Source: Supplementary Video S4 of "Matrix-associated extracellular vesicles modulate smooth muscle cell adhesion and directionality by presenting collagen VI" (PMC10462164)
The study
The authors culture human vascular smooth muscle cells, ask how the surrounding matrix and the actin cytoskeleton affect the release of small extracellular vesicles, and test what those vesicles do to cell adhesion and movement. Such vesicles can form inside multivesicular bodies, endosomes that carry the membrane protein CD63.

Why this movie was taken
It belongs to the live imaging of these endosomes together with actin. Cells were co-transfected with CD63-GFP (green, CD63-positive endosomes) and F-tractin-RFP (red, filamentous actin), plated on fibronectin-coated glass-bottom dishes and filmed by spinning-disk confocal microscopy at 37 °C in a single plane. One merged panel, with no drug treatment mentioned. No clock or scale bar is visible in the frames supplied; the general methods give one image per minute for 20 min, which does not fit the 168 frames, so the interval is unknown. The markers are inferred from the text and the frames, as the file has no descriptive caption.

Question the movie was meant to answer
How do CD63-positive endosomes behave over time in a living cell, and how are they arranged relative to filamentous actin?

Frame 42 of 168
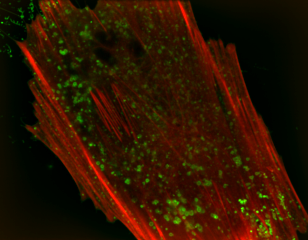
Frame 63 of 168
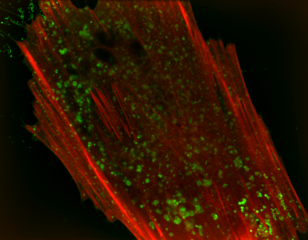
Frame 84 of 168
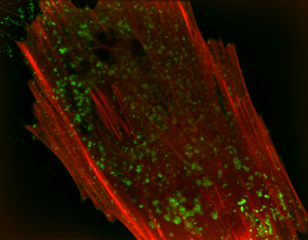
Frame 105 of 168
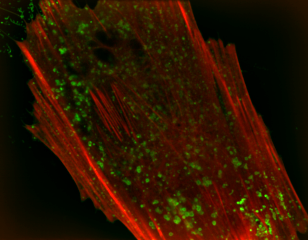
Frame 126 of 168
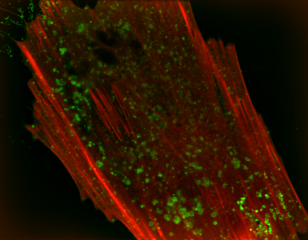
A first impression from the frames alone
The comet goes out, the endosome parks, and a new actin burst drives it back nearly the opposite way. Seen, from frame-by-frame notes: the tail is gone by about 73, the CD63 punctum remains, F-tractin flares beside it at 77-78, the punctum moves inward, and both tail and movement end by about 88-90. Inference: the endosome keeps its ability to nucleate actin during a pause, and the polarity of nucleation can be reset. A pause near the cell edge without visible loss of CD63 could also be a docking attempt at the cortex that failed. The contact may itself restart nucleation.

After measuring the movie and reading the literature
An actin-rocketing endosome stops, reignites, and backs up
In one cell, one small endosome pushed along by an actin tail stopped as the tail faded, then grew a new actin tail on its other side and went back along almost exactly the path it had come by.

The cause of this event is untested: no nucleator, microtubule, drug or depth data exist in the movies, and one test that could be run, whether local actin predicts motion, came out partly against a pure actin account. The event itself is real, seen once, in one endosome of one cell.

A faint CD63 spot runs toward the tapered corner at about 1.7 px/frame, slows as its actin tail fades, and is still for frames 69-76 (0.4 px net). It then returns at 1.6 px/frame, 177 degrees from its outward course and within 0.45 px of the outward track, and parks at about frame 90. Identity is good: small steps, and both stopping sites are empty when they should be. Its brightness is uneven, lowest at the pause, so a small depth change is possible. Drift and global focus are flat.

The actin flips sides. It lies behind the head on the way out and behind the head on the way back. In between the tail goes, but local actin falls only to under a third, then regrows from about frame 73, three to four frames before movement. So the tail goes out; the actin does not. The residual spot stays put, and may be the old tail's end rather than actin on the endosome.

Order and position favour an actin-driven restart (about 65%). Against it, the spot still moves in frames 86-90 with almost no local actin, having sat still with more in frames 69-76. A microtubule motor (about 20%) remains open and would also explain the retracing.

The same comet makes three sharp reversals. Actin dips at two of three; a stop occurs at one of three; the reversal at frame 39 does not retrace. Losing actin is therefore not required for turning. Failed docking has no support and cannot be tested in one plane.

The paper reports tail propulsion, calls it rare, and shows three stills of the outward run in Fig 2C. Neither that figure nor Fig S2 shows the reversal, and no passage read mentions it. The stills could be read as outward delivery; the full track loops, reverses and ends inward.

Nearest opened paper: pulsed actin tails with direction changes on viral particles. What is left is an endosome, a full stop, an opposite-side tail and a retraced path, once. The older endosome-comet papers were not read. I score it as a clean new case of a known kind; the other three movies cannot test it.

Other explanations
1. Microtubule motor (or myosin on a bundle) drives the return with actin as passenger or trigger (about 20%). For: retrace within 0.45 px over the whole return; motion continues at f86-90 with red +19 or less. Against: actin rises first and trails the head. Microtubules not imaged; cannot be excluded.
2. Tail leaves the focal plane rather than disassembling (about 5%). For: one plane, green dips at the pause. Against: the tail dims in place along its length over f61-70 while the punctum stays visible; global focus flat; the new tail is on the other side.
3. Recoil or contraction of the old tail pulls it back (about 5%). Against: the old tail is gone and the new one grows behind the punctum. A remnant of the old tail seeding the new one is NOT excluded.
4. Two endosomes (about 3%). Against: continuous track, sites empty before and after. For: uneven green contrast.
5. Channel shift mimics the side flip (<3%). A fixed shift cannot change sign; the offset changes by about 2.5 px in x and 4.5 px in y. A shift of up to about 1 px would hide whether paused actin was a shell or one-sided.

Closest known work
NEAREST: PMC7407605 (opened, passages): Ebola nucleocapsid-like structures move on pulsative Arp2/3 actin tails; pulses 'appear to correlate with' changes in direction. Same: intermittent actin tied to altered movement. Left as new: a CD63 endosome, a full stop, an opposite-side tail, and a 177 deg return on the same path, once.
PMC11076292 (opened, passages): symmetry breaking of actin clouds gives mitochondrial comet tails and transient random-direction motion. Same: candidate mechanism. Differs: organelle; no stop-and-reverse of one run in the passages.
PMC2921345 (opened, passages): Toca-1/N-WASP vesicles with tails behind, about 60 nm/s. Differs: overexpression; no reversal in passages.
PMC3236215 (opened, passages): dynamin2 and microtubules affect comet length and speed; bears on rival 1.
Search results only, not opened: PMC2738636 (bead symmetry breaking); PMC10662051 (motor-driven vesicles run, pause and reverse).
The paper's ref 33 (endosome tails in Xenopus eggs) was not read; an older endosome paper I tried by id was not in the open collection. The older comet literature is therefore under-searched and may contain this behaviour.

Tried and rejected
Second endosome, drift, repeated frames, global defocus and fixed channel shift, each as a full explanation. 'Actin dips at every turn': holds near f29-31 and f38-40 and at f72, fails at f15-16 and f19-22 (turns to 146 deg with head actin 100-120). 'Retracing is general': fails at f39. 'Actin level sets speed': fails at f86-90 against f69-76. 'The return leaves the outbound track at its end', in my first version: an artefact of the truncated reference path, withdrawn. No later restart at the parked site: green stays to f165, the last frame sampled, no red comet detected there. The red detector finds the known comet at f6-66 and f77-84, and a second short burst near (180,60), f161-168, at a green punctum. Green tracking before f55 locked onto a stationary neighbour and was discarded; earlier heads come from the growing red front. Docking: no evidence.

